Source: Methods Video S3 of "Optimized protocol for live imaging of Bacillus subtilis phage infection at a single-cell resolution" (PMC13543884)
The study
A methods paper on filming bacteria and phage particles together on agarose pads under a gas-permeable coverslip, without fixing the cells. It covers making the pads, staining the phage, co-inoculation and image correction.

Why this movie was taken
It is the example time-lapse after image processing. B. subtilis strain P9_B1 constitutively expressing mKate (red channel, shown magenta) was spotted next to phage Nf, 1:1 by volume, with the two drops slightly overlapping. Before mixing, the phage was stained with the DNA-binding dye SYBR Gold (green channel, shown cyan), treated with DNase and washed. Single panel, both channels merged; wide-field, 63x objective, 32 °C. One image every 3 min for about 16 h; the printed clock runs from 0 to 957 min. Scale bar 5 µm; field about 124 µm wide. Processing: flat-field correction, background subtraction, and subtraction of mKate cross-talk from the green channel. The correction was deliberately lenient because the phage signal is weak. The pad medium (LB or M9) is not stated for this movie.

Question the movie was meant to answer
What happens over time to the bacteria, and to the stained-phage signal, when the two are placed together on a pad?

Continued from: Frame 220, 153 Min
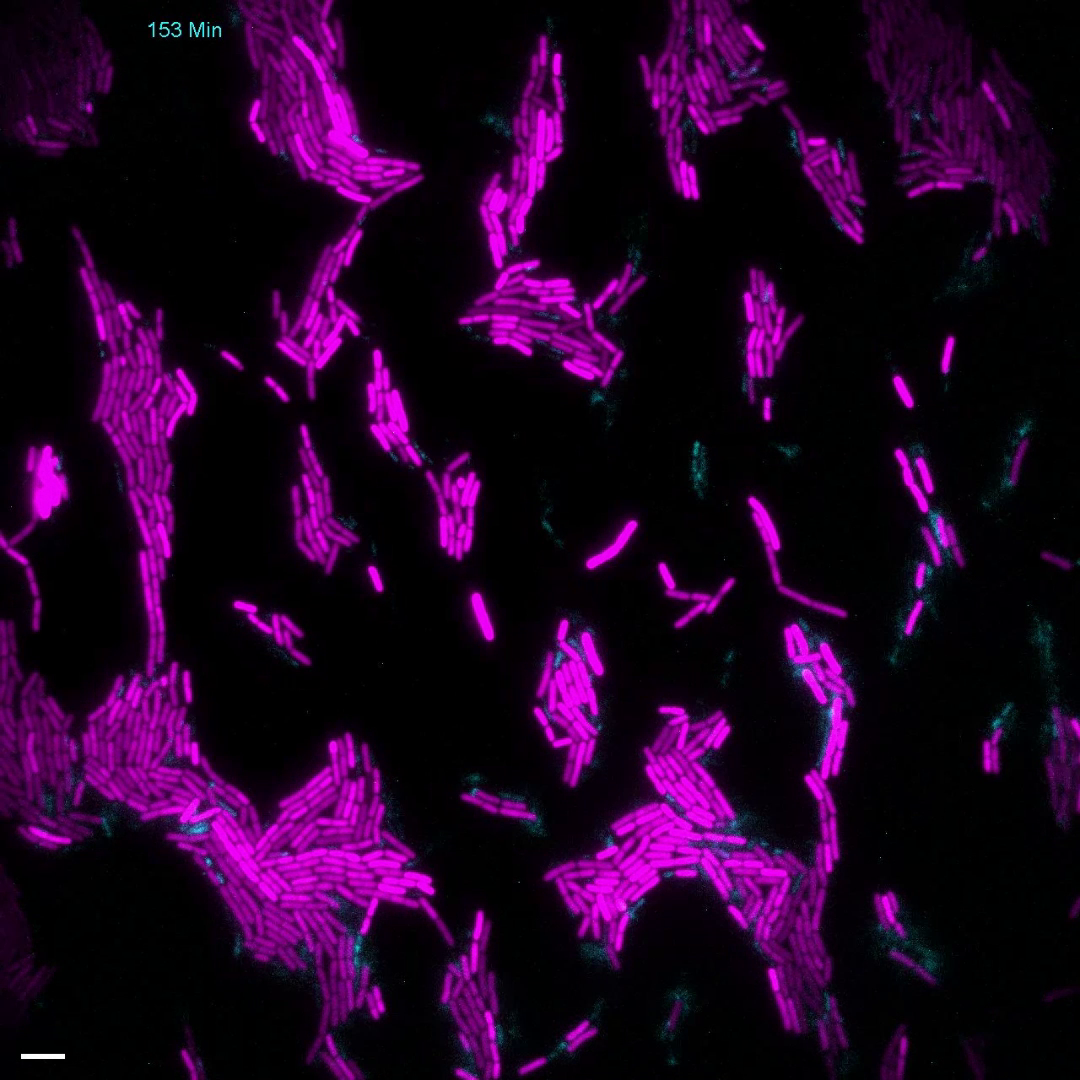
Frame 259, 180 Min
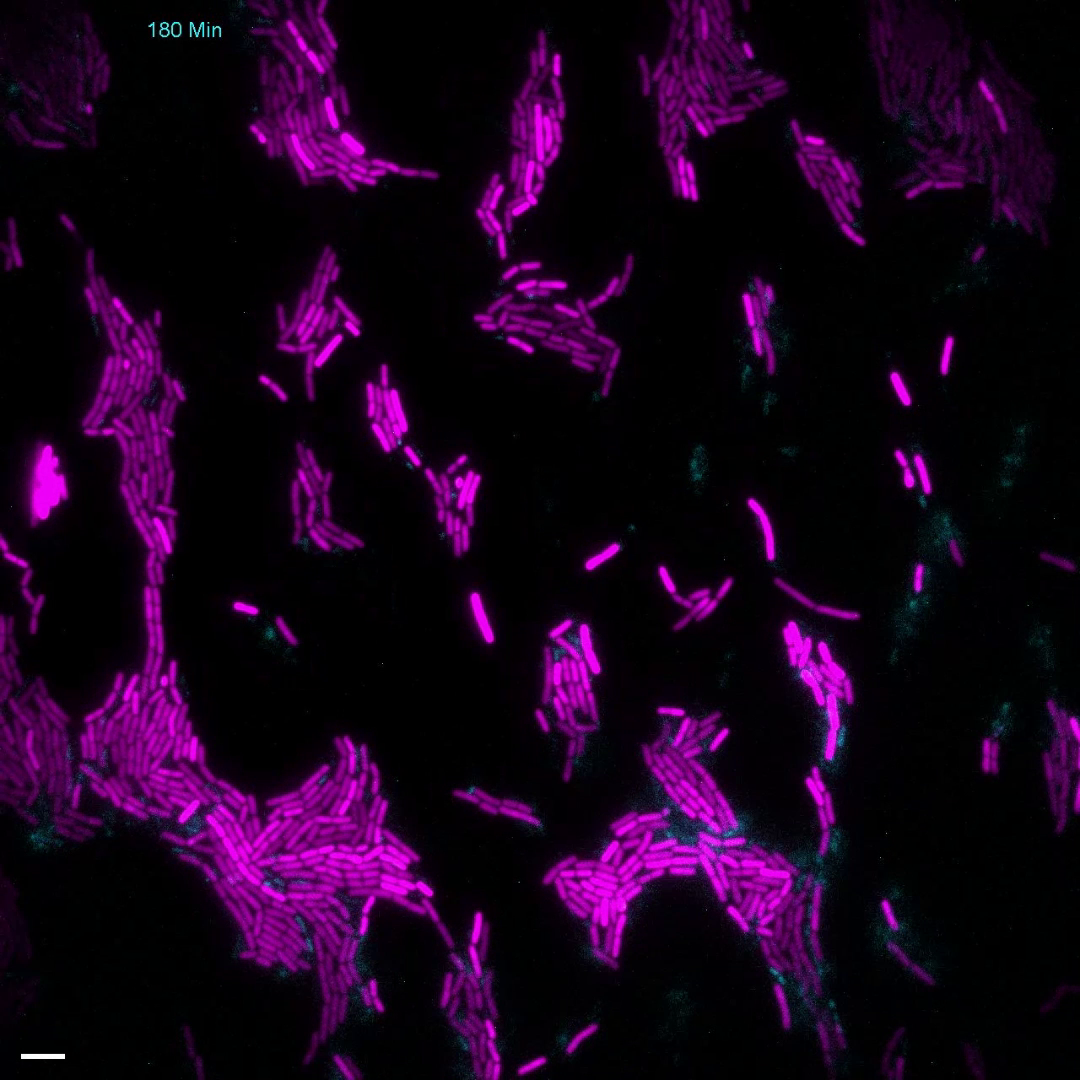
Killing now breaks the microcolonies apart, and little new growth replaces the lost cells. The bridge between the upper colony and the group below it fails by about 162 min, as linking rods lose mKate. In the same few minutes that lower group loses its pointed end and several flank cells, leaving survivors spread apart. Scattered groups and isolated rods also thin out, often with only a brief haze of dye. Losses from many exposed edges at once fit reinfection by progeny from earlier bursts, although virions are not resolved.

In one right-hand group a rod swells after its chain neighbour fills with dye: from about 156 min its near end bulges, and by 165 min it is a bright, pear-shaped body that persists to 180 min. It is probably losing wall locally while its membrane holds, perhaps through endolysin from the lysed neighbour. The oval body in the small central group differs: it has sat there since 0 min and is not a product of this killing.

Several bright isolated rods remain intact; an attached slim chain still lengthens slightly. mKate dims across many surviving colonies, perhaps through bleaching, reduced synthesis or lost neighbouring glow, so dimming alone is not death.

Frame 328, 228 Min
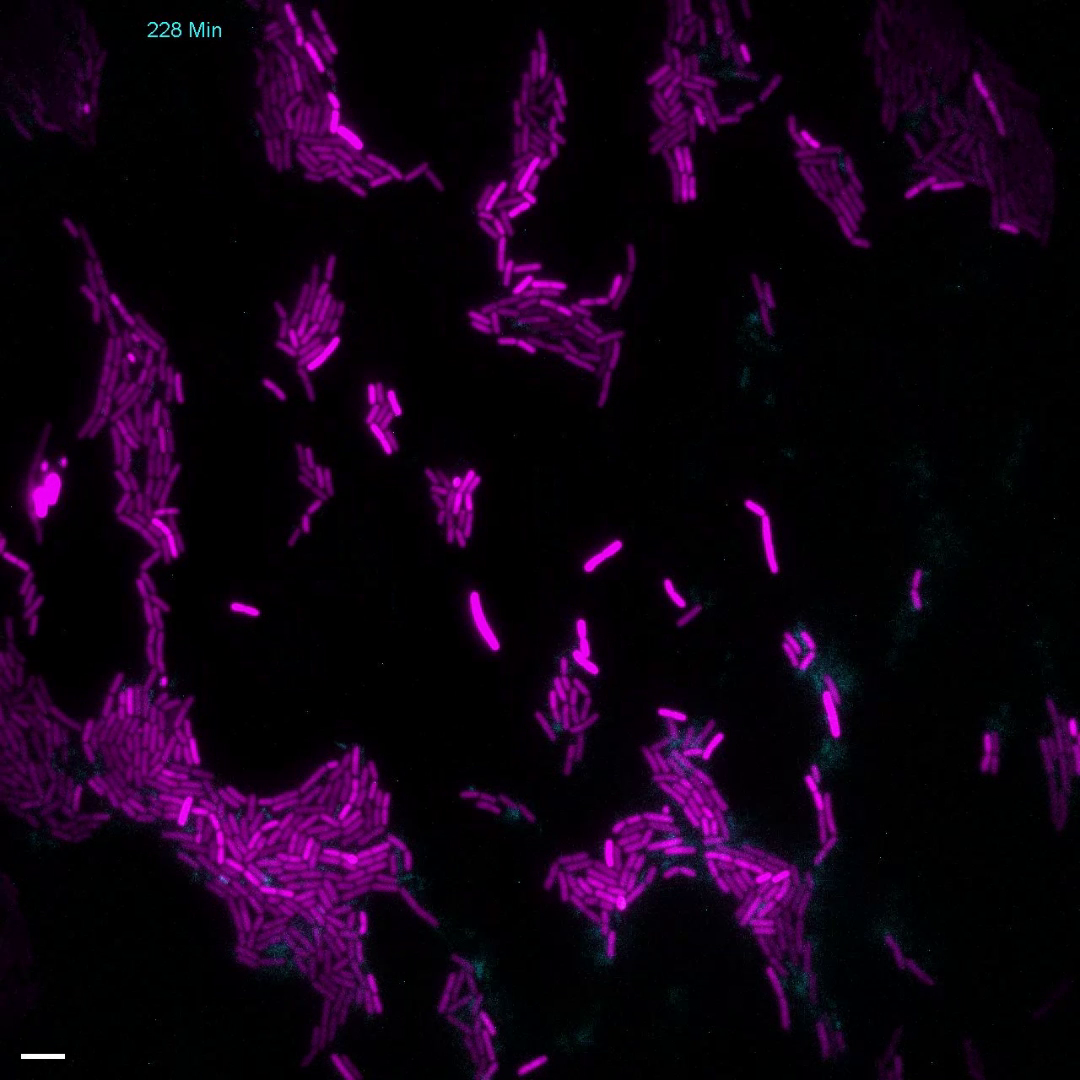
Lysis continues to outpace growth, and it now reaches the interiors of large colonies. The arched colony loses most cells at its crown around 204 to 210 min beside a brief burst of dye, leaving its halves barely joined. In the large fan-shaped colony, gaps open between files and survivors swing into disorder. This piecemeal loss at many sites fits repeated, unsynchronised rounds of infection. Growth has not stopped: the tall upper colony extends a chain that now touches the group below.

Fate differs even between attached cells. The slim chain that had been lengthening disappears by about 204 min, while its thick partner survives. Phage replication may favour active hosts, but two bright isolated rods elsewhere also vanish, so strong mKate is not reliable protection.

The swollen, pear-shaped cell bursts between 186 and 189 min, and the rod attached to it goes in the same interval, leaving one dye haze. It survived about half an hour after swelling began, so wall damage need not kill at once but here ended in rupture. The brightest clump shrinks and small rounded bodies stand clear of it. A body lay at its edge by 42 min, so they are probably uncovered rather than newly formed. The oval body in the central group persists unchanged.

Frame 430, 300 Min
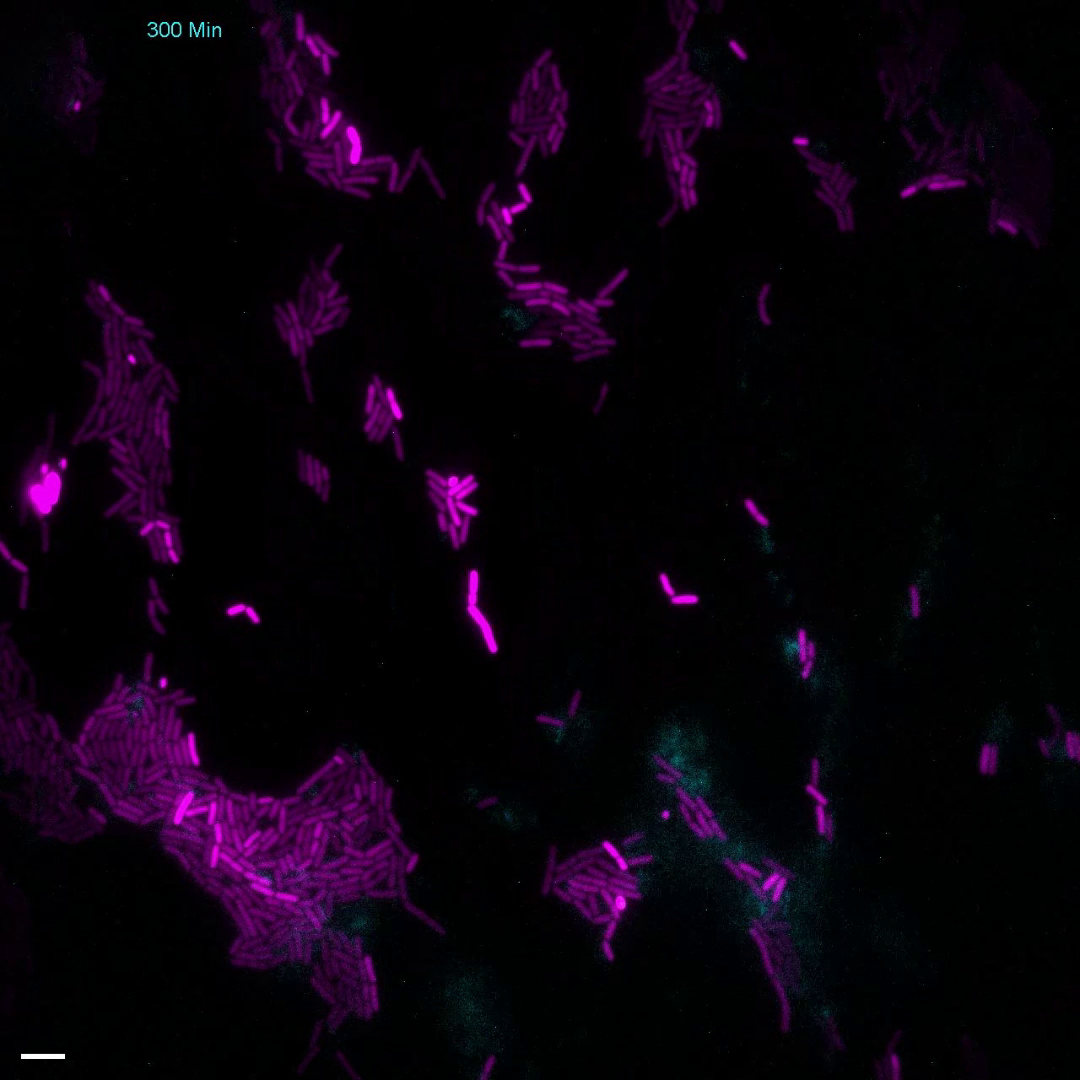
Lysis still outpaces growth, but survivors in its midst are resuming division. The joined colonies near the lower centre lose their arch by about 264 min, and by 300 min the right-hand colony is reduced to fragments in a widening dye haze, probably DNA released by lysed cells. The link from the long colony to the large fan-shaped one fails by about 270 min. Yet the fan-shaped colony stays largely intact, so the spread remains uneven.

Several bright isolated rods lengthen and kink into two-cell chains, probably bending where new division septa separate. The central one grows from about 7.8 to 10.7 µm since 228 min, a doubling time near 160 min, about four times slower than at the start. One paired rod kinks after its slim partner lyses by 240 min. Another chain lengthens and slims until 294 min, then loses its lower cells by 300 min, leaving dye along their track. Renewed growth may make hosts productive for Nf again, though resistance in the others is untested.

Steady growth makes infection-driven arrest unlikely for the rods that divide; a delayed or stressed growth state fits better.

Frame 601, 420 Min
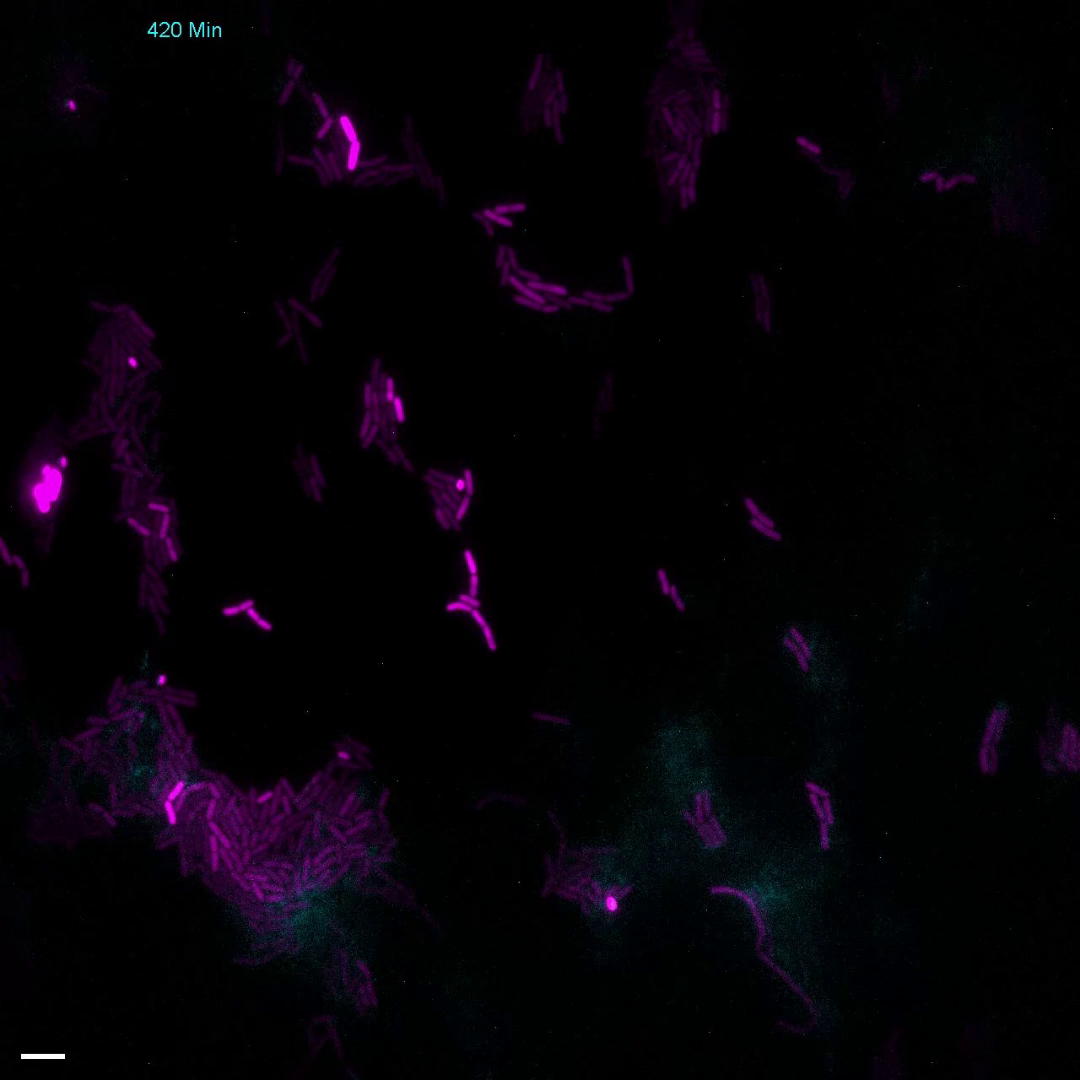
Killing now reaches the last large refuge while scattered survivors keep growing. The fan-shaped colony loses its lower lobe, and the adjoining lobe hollows out amid a spreading dye haze, probably DNA from cells that lysed inside it. Its core remains but loosens into short, disordered files. Losses creeping over two hours fit continued infection, perhaps slowed because starved hosts yield fewer phage.

Outside it, the paired rods near the right edge roughly double in length. The thick central chain adds cells and pushes a side branch out from about 320 min. Two thick isolated groups become slimmer, dimmer chains, so growth may be diluting mKate. Within the lower-right haze, a slim chain elongates into a long curve as its companions disappear. These cells may be resistant or simply not yet infected.

Several small rounded bodies, including the oval one present in the small central group since 0 min, neither grow nor burst while neighbours die. Spores or other dormant cells fit them best so far, and endospores are known to be refractory to phage infection (PMC13561409), but no spore marker was filmed.

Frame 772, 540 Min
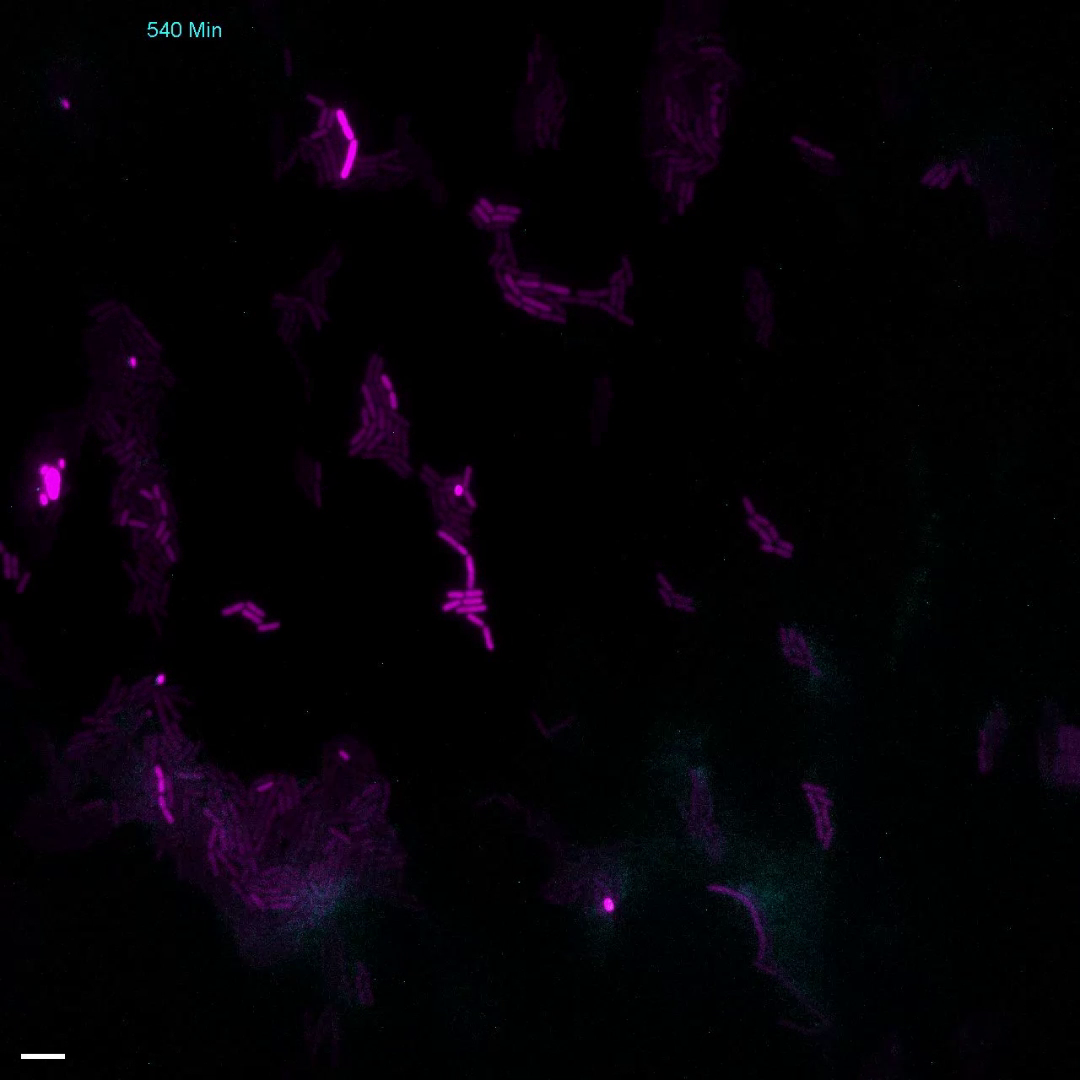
Killing and regrowth now run side by side, both slowly. The fan-shaped colony dims by about 30% over the two hours without a sharp burst. Along its lower side rod outlines dissolve into a diffuse mKate and dye haze, and a patch near its upper edge turns smooth, but separate rods remain clear across its core. Asynchronous lysis could blur the lower side; starvation autolysis and loss of focus could contribute. Dimming alone is not death, because the growing left-hand chain dims by a similar fraction. The small group near the lower centre loses its last clear rods, yet the bright rounded body inside it persists, as do others elsewhere, consistent with dormancy.

Survivors keep dividing outside the big colony. The thick central chain reaches the group above by about 459 min, and its side branch becomes a stack of parallel rods, probably as daughters separate and slide past one another. The isolated left-hand chain and several right-hand chains fold into similar clusters, gaining roughly 40 to 90% in area: doubling takes about 2 to 4 h, against 40 min at the start.

The long curved chain keeps its upper half, while its lower half thins to a faint thread with a clearer tip; no burst is seen, so its fate is open.

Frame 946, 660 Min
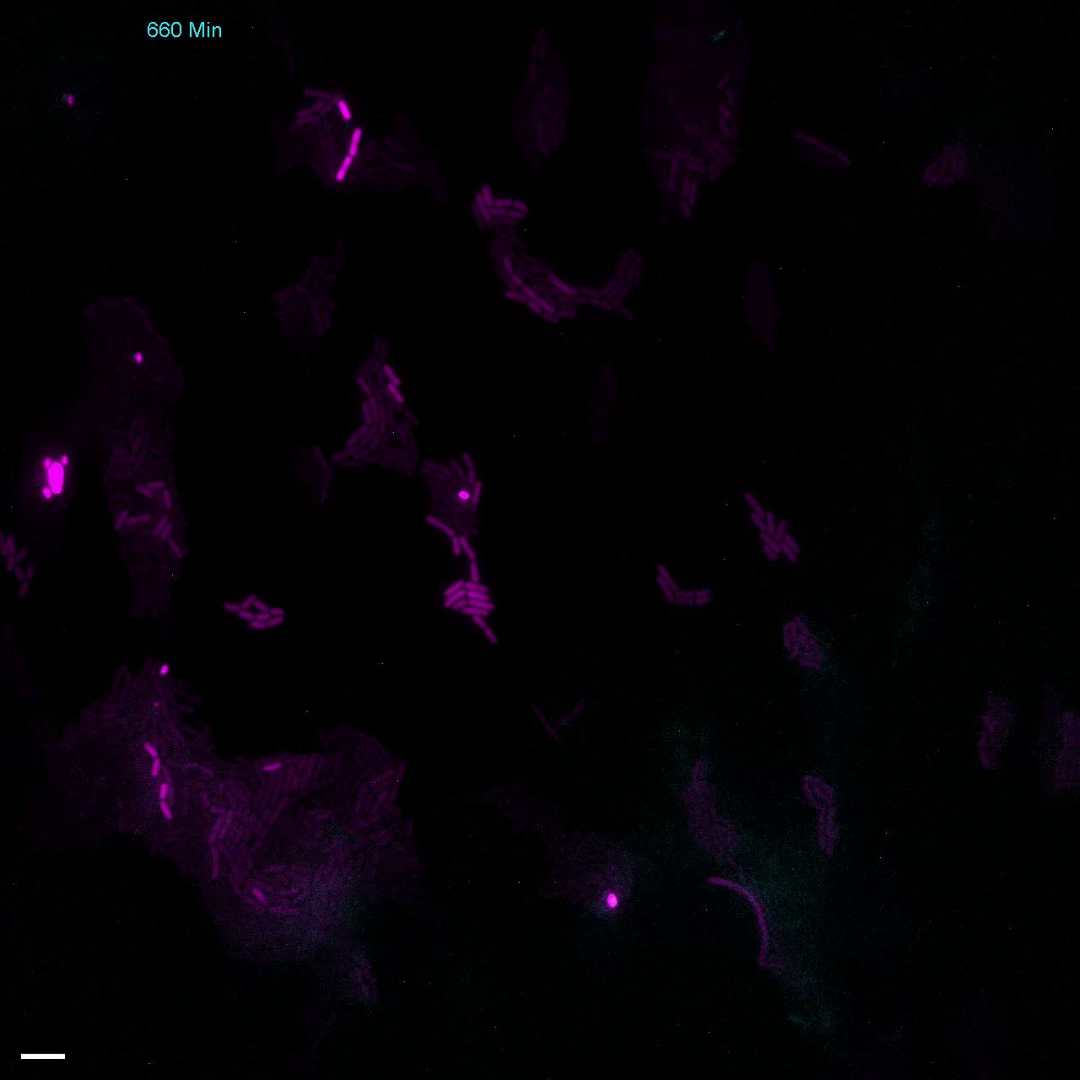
Regrowth now outpaces visible killing, though division stays far slower than at the start. Survivor groups gain roughly 20 to 40% in area over two hours. In the thick central chain, the stack gains rods, and at about 639 min its upper arm breaks and folds as linked cells separate. The isolated left-hand cluster buckles into a small ring. The bright chain in the fan-shaped colony splits into spaced rods, while several right-hand clusters become broader and dimmer, consistent with growth diluting mKate. Survivors may be resistant, poorly infectable in this slow state, or simply unreached by phage.

Death continues cell by cell. The detached tip of the long curved chain takes up dye at about 570 to 579 min and fades by 660 min, so its lower half is now dead while the upper half persists; resistance is less likely for that lineage. A single dyed rod appears in the fan-shaped colony at 639 min and is lost by 660 min, when another marks the tall upper colony. These probably report newly permeable cells, from Nf or autolysis. A compact bright body at the fan's upper edge vanishes by 561 min, so not all such bodies persist.

The fan-shaped colony's right lobe fills and widens slightly with dim rods, suggesting that faint survivors are regrowing there.

